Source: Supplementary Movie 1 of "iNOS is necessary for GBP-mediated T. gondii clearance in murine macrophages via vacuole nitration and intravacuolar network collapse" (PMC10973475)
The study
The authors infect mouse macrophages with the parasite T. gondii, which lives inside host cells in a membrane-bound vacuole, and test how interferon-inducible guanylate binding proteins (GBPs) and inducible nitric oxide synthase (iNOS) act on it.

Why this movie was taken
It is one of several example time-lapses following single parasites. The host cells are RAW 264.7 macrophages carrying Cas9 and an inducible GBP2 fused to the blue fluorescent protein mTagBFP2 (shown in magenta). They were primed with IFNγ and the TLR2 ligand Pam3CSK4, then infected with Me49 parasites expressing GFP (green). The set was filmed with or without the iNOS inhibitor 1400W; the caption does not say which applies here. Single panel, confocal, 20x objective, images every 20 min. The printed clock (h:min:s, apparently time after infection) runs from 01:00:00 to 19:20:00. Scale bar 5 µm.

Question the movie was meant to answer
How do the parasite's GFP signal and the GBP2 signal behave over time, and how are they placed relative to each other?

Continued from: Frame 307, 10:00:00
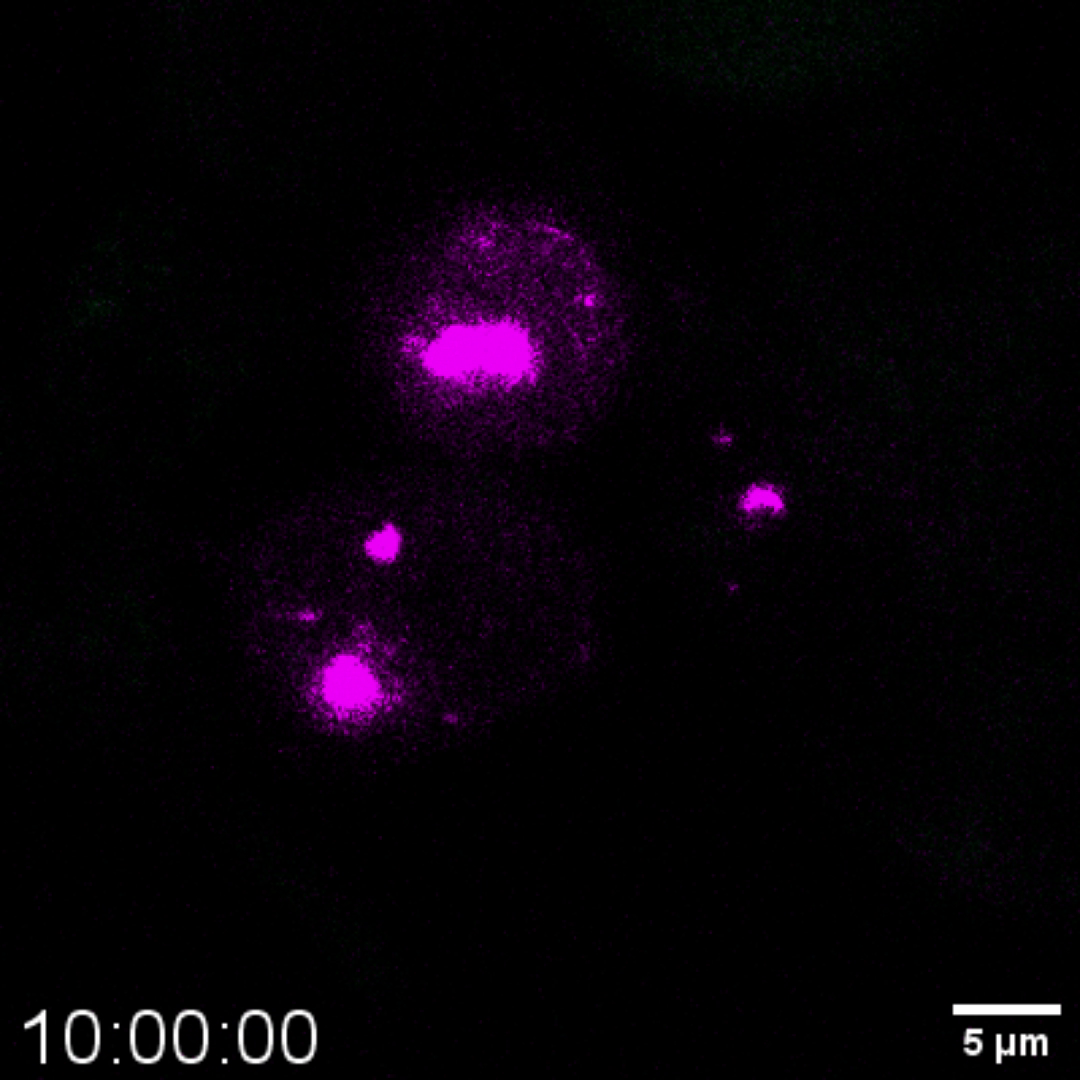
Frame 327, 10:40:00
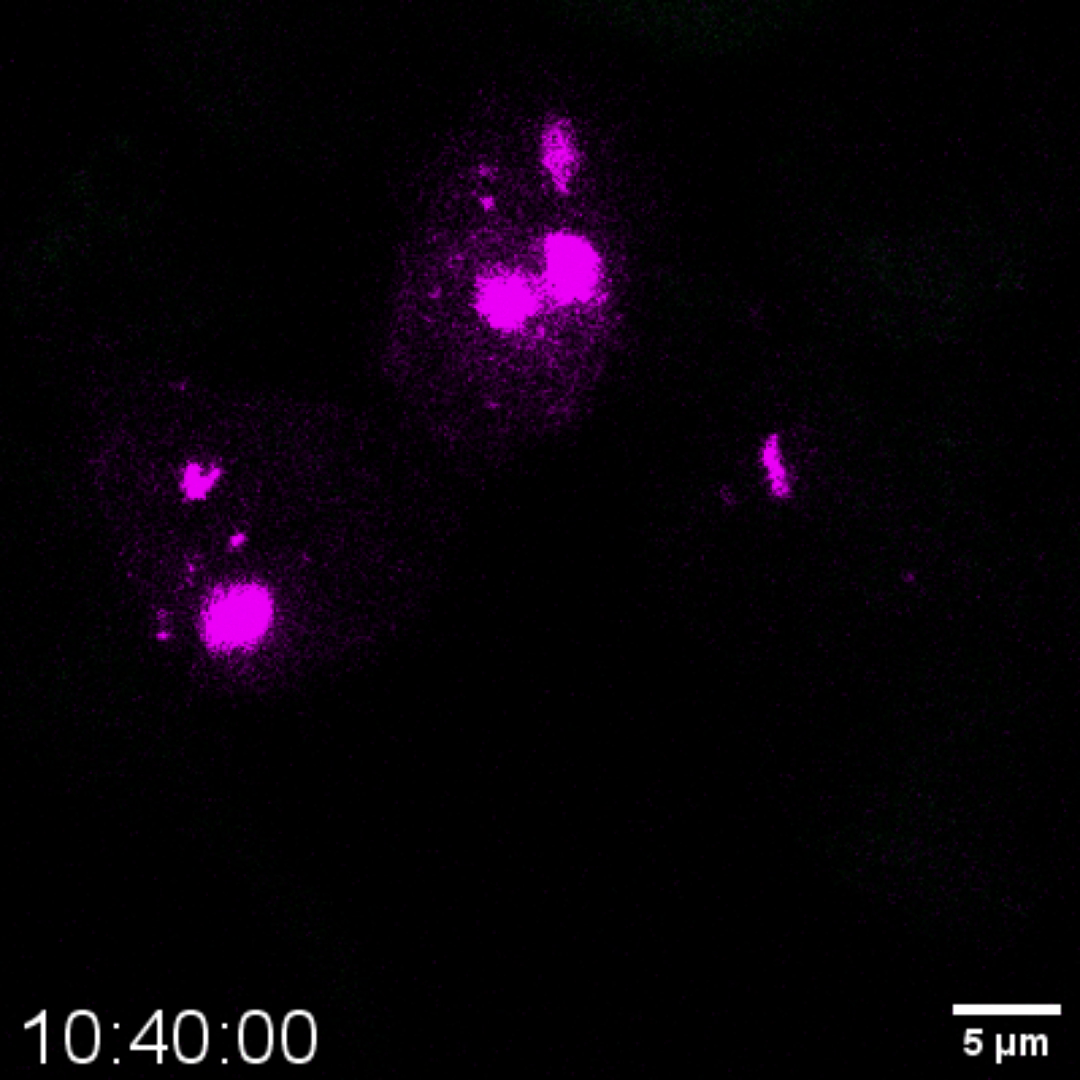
The two large GBP2 bodies in the upper macrophage have not fused. They separate clearly at 10:20, with a gap between them, and touch again in a different orientation at 10:40. That corrects my 10:00 reading of a single mass: they are probably distinct, stable assemblies pushed together and apart as the cell moves. A third GBP2 structure forms or comes into focus near the cell's far margin, a loose strand at 10:20 and a more compact oblong at 10:40, perhaps puncta gathering.

The lower macrophage moves several micrometres away from its neighbour and carries its GBP2 bodies with it, so both lie inside it. The presumed corpse's dense body stays intact. The smaller body becomes notched, possibly because the punctum beside it at 10:20 joined it.

The isolated GBP2 structure is now a thin rod that has turned about a quarter circle. It never closes into a ring, so a plate-like aggregate or a fragment of old coat seems likelier than active targeting. No GFP-positive parasite is visible.

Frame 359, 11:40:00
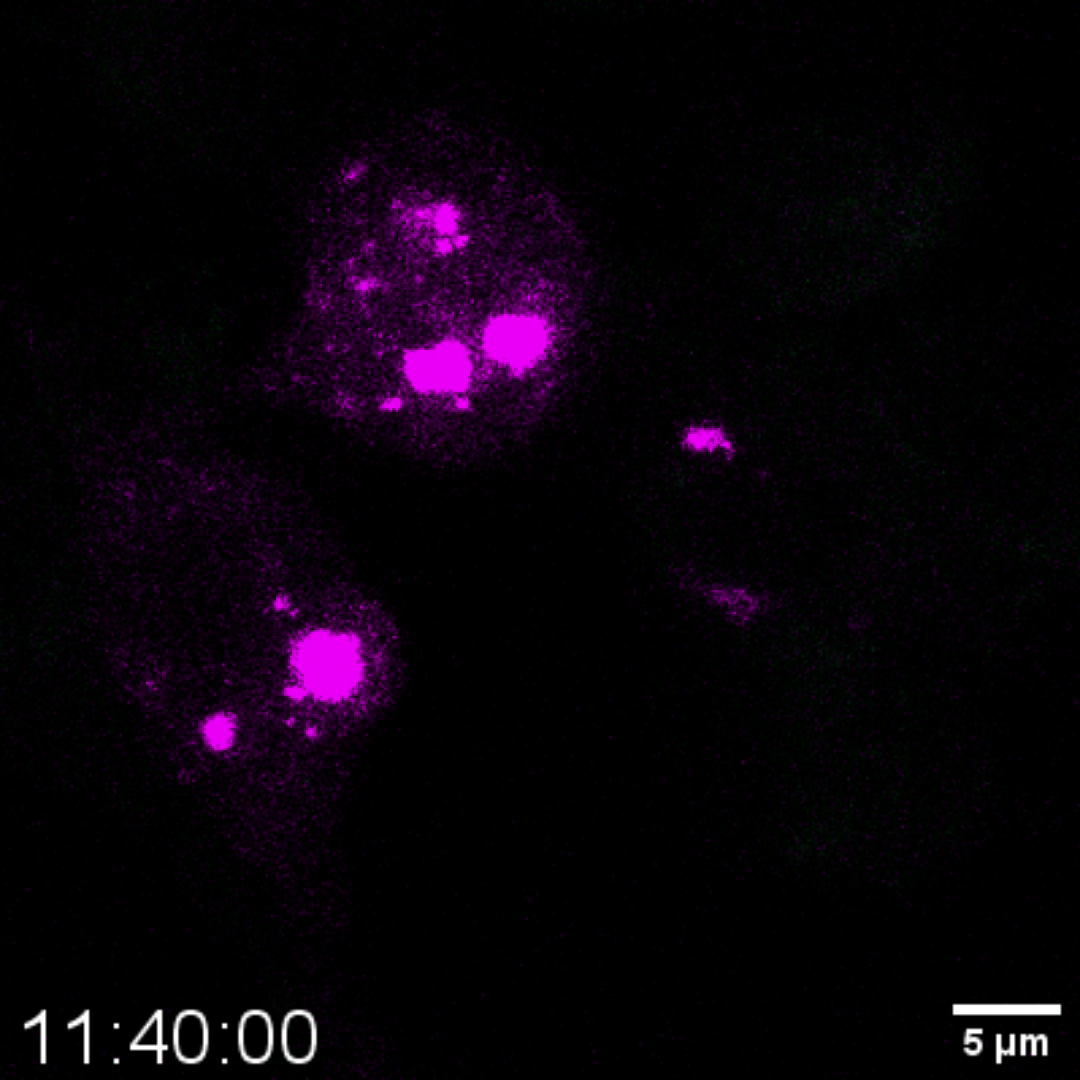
The macrophages keep moving without a visible parasite, and their GBP2 structures differ in stability. In the upper cell, the two large bodies keep their size as they swing around each other, meet at 11:20 and part again, supporting separate, cohesive assemblies. The third structure compacts at 11:00, then loosens into a cluster of puncta. That corrects my suggestion that puncta might be gathering there: it is probably a loose, reversible cluster, although cell rotation may also have exposed more puncta.

The lower macrophage lengthens away from its neighbour, and the presumed corpse's GBP2 ends in a bulge at its margin. The body stays dense and about 3 µm wide, more than seven hours after GFP loss, with no visible clearance. The smaller body travels around it and rounds up, probably carried by the cell's reshaping or transport.

The isolated rod keeps turning and looks shorter, perhaps because it tilts. A faint GBP2 patch appears several micrometres away at 11:20, possibly in the same unseen cell; neither contains GFP.

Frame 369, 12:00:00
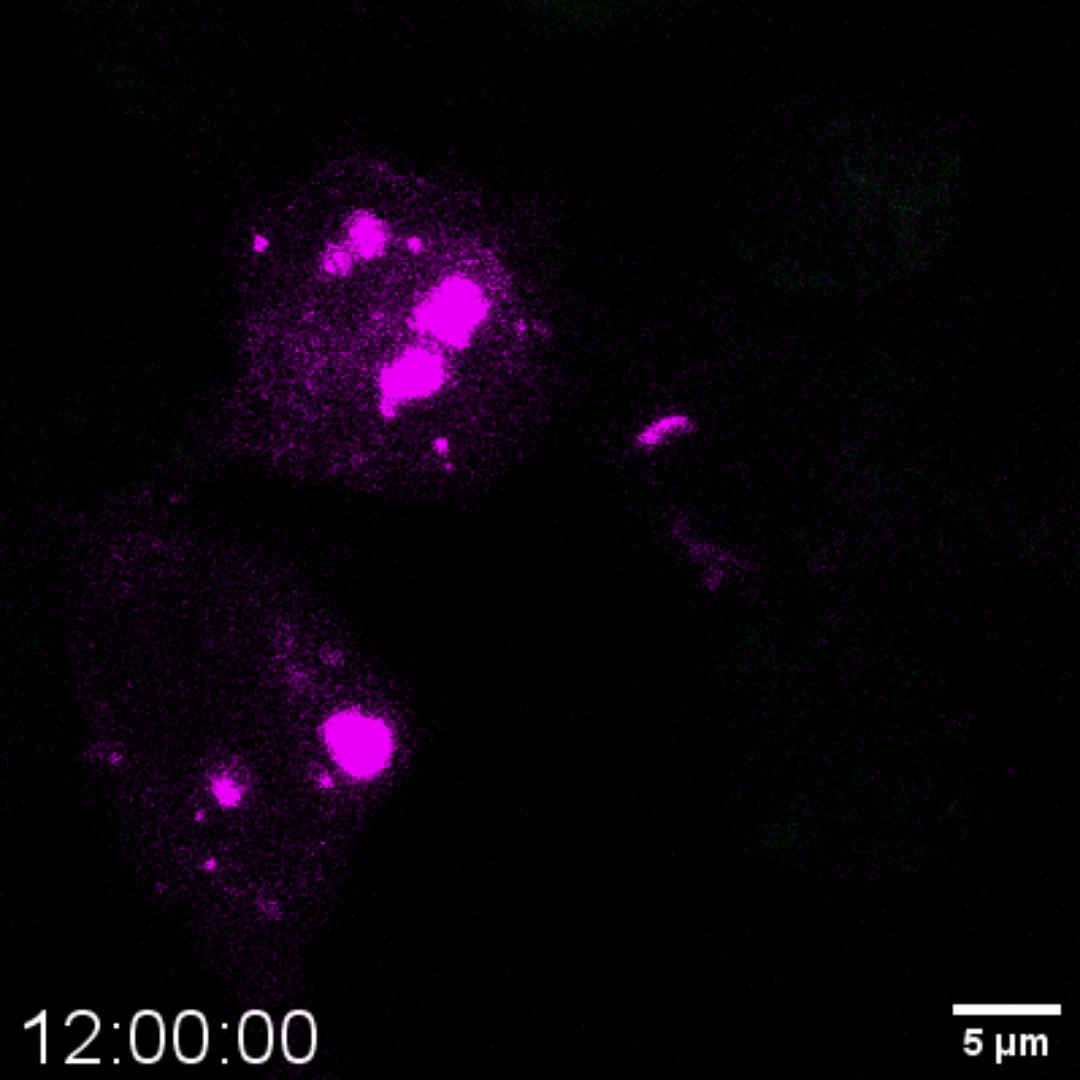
The macrophages keep carrying old GBP2 assemblies, with no new targeting visible. In the lower cell, the presumed corpse's GBP2 slides about 4 µm along the margin toward the narrowing end, and the bulge around it flattens. The smaller body shifts the same way by less, so whole-cell movement probably combines with internal transport or reshaping. The larger body remains dense and about 3 µm wide eight hours after GFP loss, still without visible clearance; the smaller one looks dimmer and ragged, through loosening or a change in focus.

In the upper macrophage, the two large bodies draw close again but stay distinct. The loose cluster tightens into a compact body with a smaller neighbour, supporting reversible clustering.

The isolated GBP2 rod is now a thin arc, longer than at 11:40, so its earlier shortening was probably tilt. Its curve revives the possibility of a partial coat on GFP-negative remains, though a bent plate-like aggregate fits equally well.

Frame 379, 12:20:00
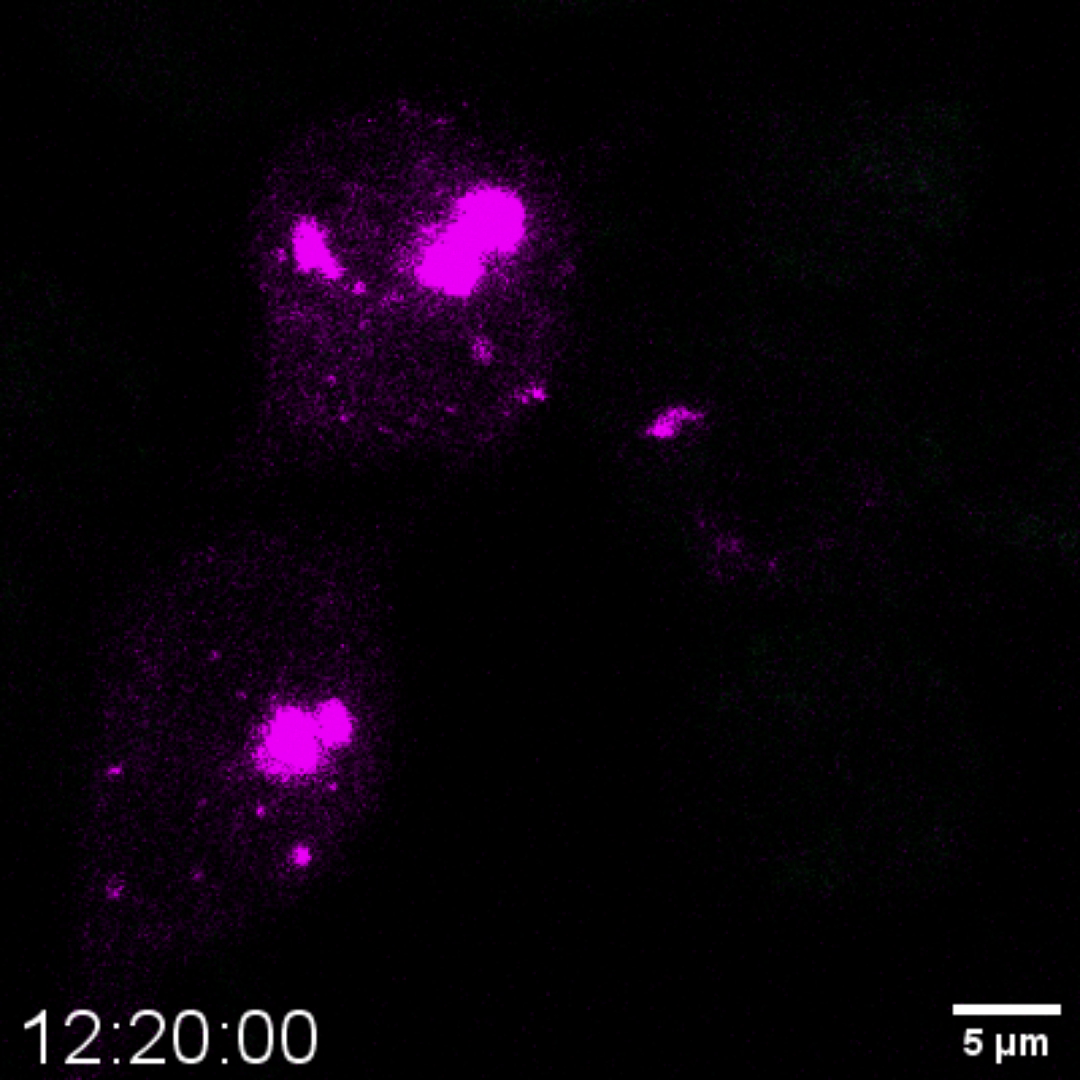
The macrophages keep repositioning their old GBP2 assemblies, and no GFP-positive parasite is there to target. In the upper cell, the two large bodies move together about 5 µm while the cell's outline shifts only about 2 µm, so the cell is probably transporting them or rearranging its contents. They now touch with no visible gap, but both lobes remain distinguishable and they have parted before, so this is probably contact rather than fusion. The loose cluster and its neighbour become one wedge-shaped body nearer the opposite margin.

In the lower macrophage, the presumed corpse's GBP2 moves about 3 µm back inward while the cell's tapered end swings round. It is still about 3 µm wide, more than eight hours after GFP loss. A smaller body now abuts it on the margin side, probably the earlier companion carried around it, though nearby puncta could have gathered there.

The isolated arc stays open and becomes thicker and uneven, probably by tilting, so its identity remains unresolved.

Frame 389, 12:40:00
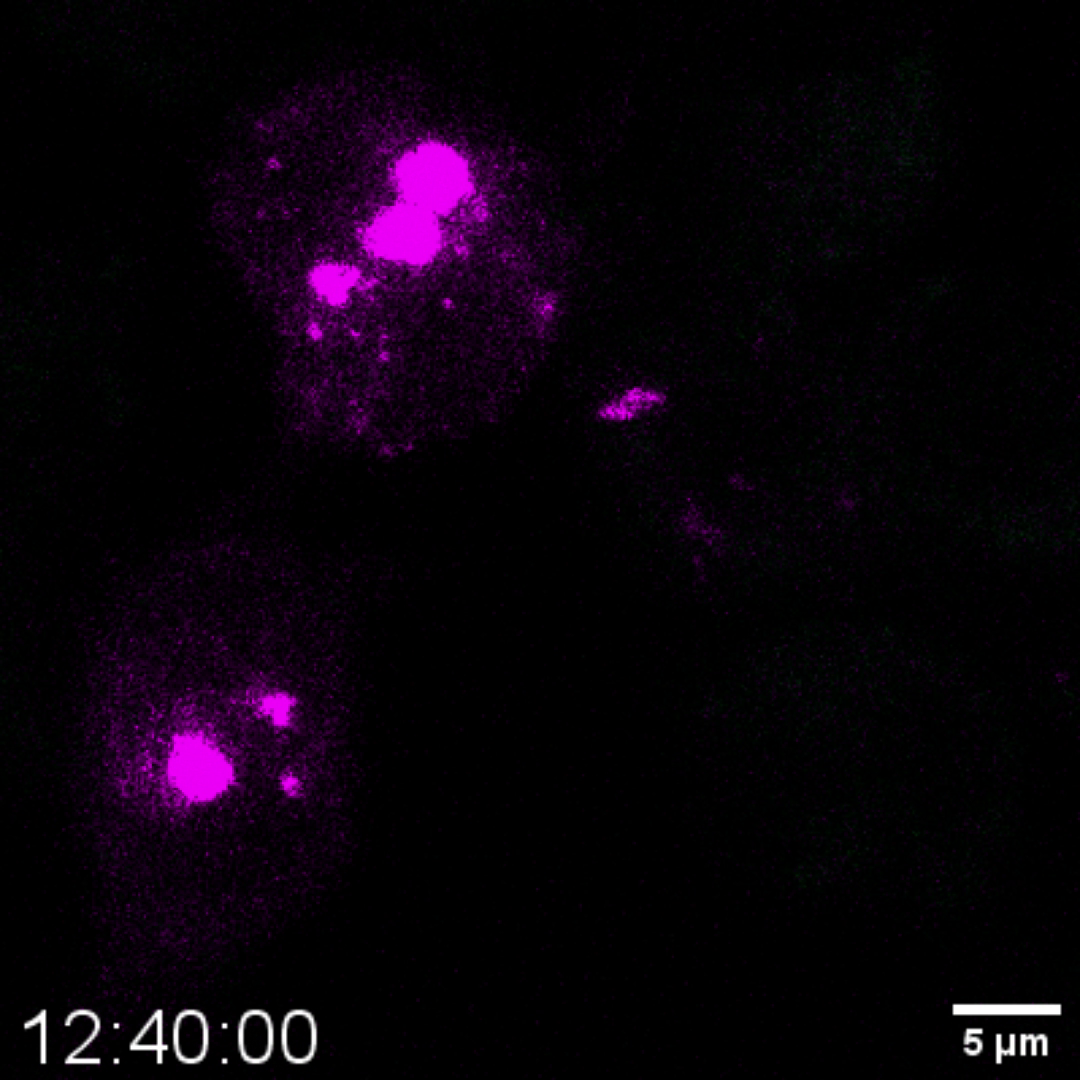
The macrophages continue to move their GBP2 assemblies through the cytoplasm, and no GFP-positive parasite is visible to provoke new targeting. In the lower cell, the presumed corpse's body travels about 4 µm toward the opposite side, leaving the smaller body that abutted it. Their separation from about 2 to 4.5 µm shows that contact had not bound them firmly together. The cell outline shifts much less, so internal transport or cytoplasmic rearrangement probably contributes. The larger body remains about 3 µm wide more than eight and a half hours after GFP loss, with no visible clearance.

In the upper macrophage, the two large bodies shift about 3 µm and show a sharper waist, supporting contact rather than fusion. The wedge-shaped third body becomes more compact and moves closer to them, perhaps drawn inward as the cell reshapes.

The isolated GBP2 structure looks thinner and straighter again, consistent with turning. It and the faint patch shift in a similar direction, modestly supporting a shared, unseen host cell.

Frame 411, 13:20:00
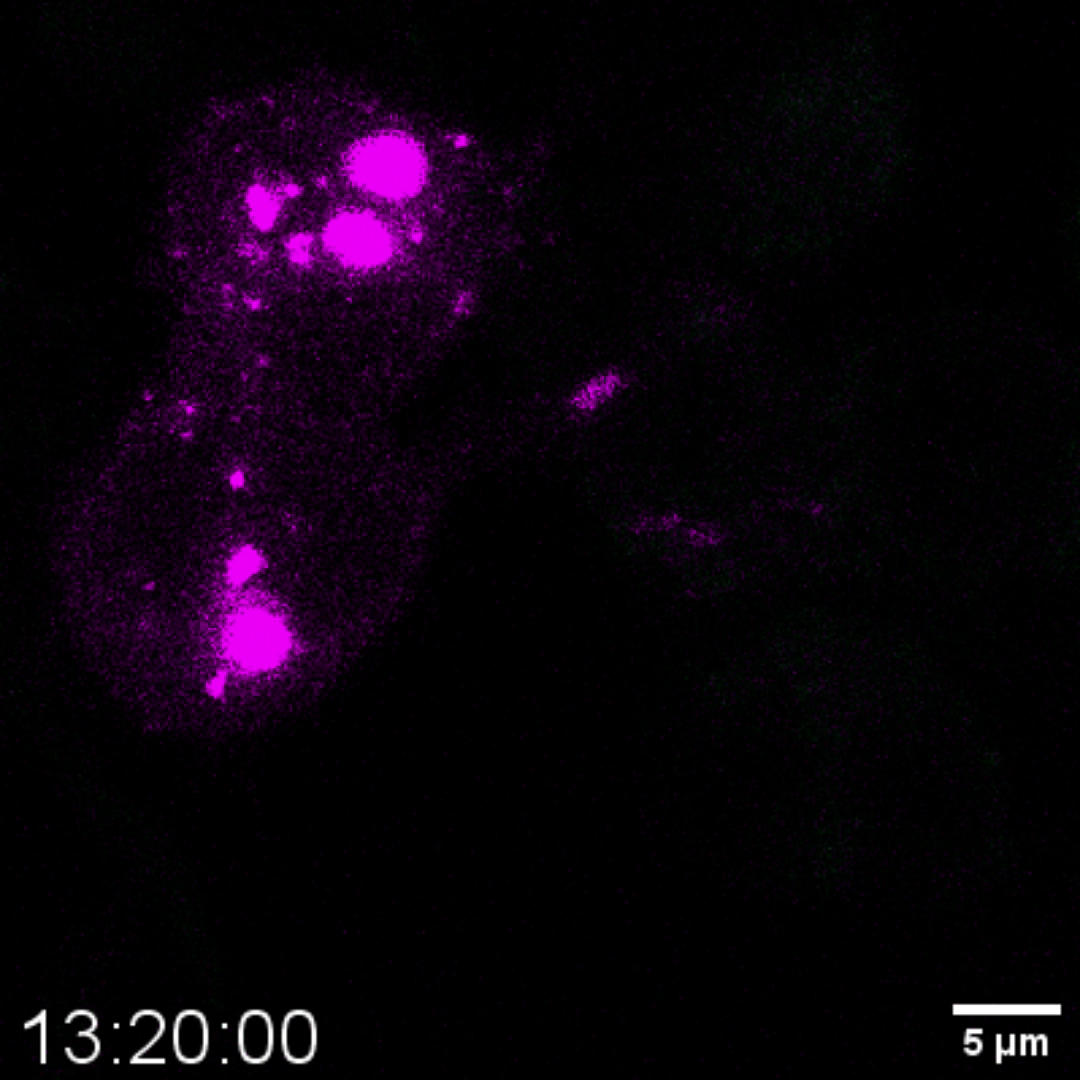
The lower macrophage crawls into its upper neighbour, and the two are now in close contact. Its leading margin reaches the neighbour by 13:00 while its trailing end retracts by roughly 12 µm, leaving a rounder cell, as expected of amoeboid migration. By 13:20 their GBP2 hazes run together with no clear boundary. Overlap or tight apposition is likelier than fusion, since puncta sit at the junction but none can be followed across it.

The presumed corpse's body first travels with the cell, then moves about 6 µm across it while the outline shifts little, again implying internal transport. It remains about 3 µm wide more than nine hours after GFP loss.

In the upper cell, the two large bodies part, confirming that they had only touched. The third body loosens, and two smaller bodies now lie beside them.

Faint GBP2 haze now stretches from the contact region toward the isolated rod, perhaps a thin process of its dim host. No GFP-positive parasite is visible.

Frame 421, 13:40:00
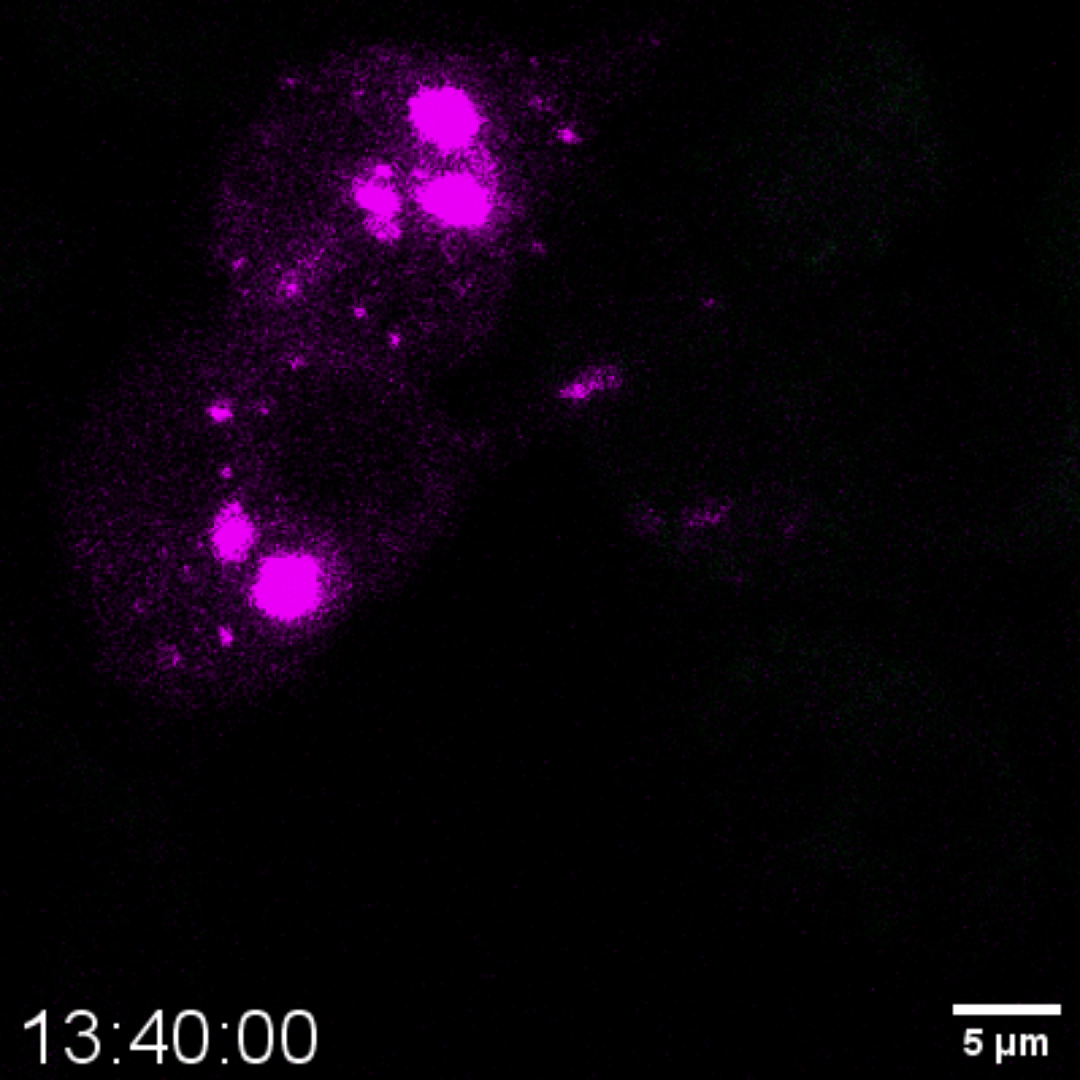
The paired macrophages stay in contact while both shift the same way, with the lower one apparently following its neighbour. The upper cell's far margin advances by 2 to 3 µm and the lower cell's trailing margin draws in by about 1 µm. The narrowing between them persists, which favours two apposed or overlapping cells over fusion, although their GBP2 hazes still show no clear boundary.

In the upper cell, the two large GBP2 bodies move about 3.5 and 5 µm, somewhat more than the margin, so internal rearrangement probably adds to migration. They remain separate. The third body and a smaller one beside it gather into a lobed cluster, again suggesting loose, reversible association.

The presumed corpse's GBP2 moves about 3 µm and swings around its companion without losing its compact form, more than nine and a half hours after GFP loss.

The isolated rod barely moves, and the haze leading toward it is weaker, so a stable process from its host is less convincing. No GFP-positive parasite is visible.

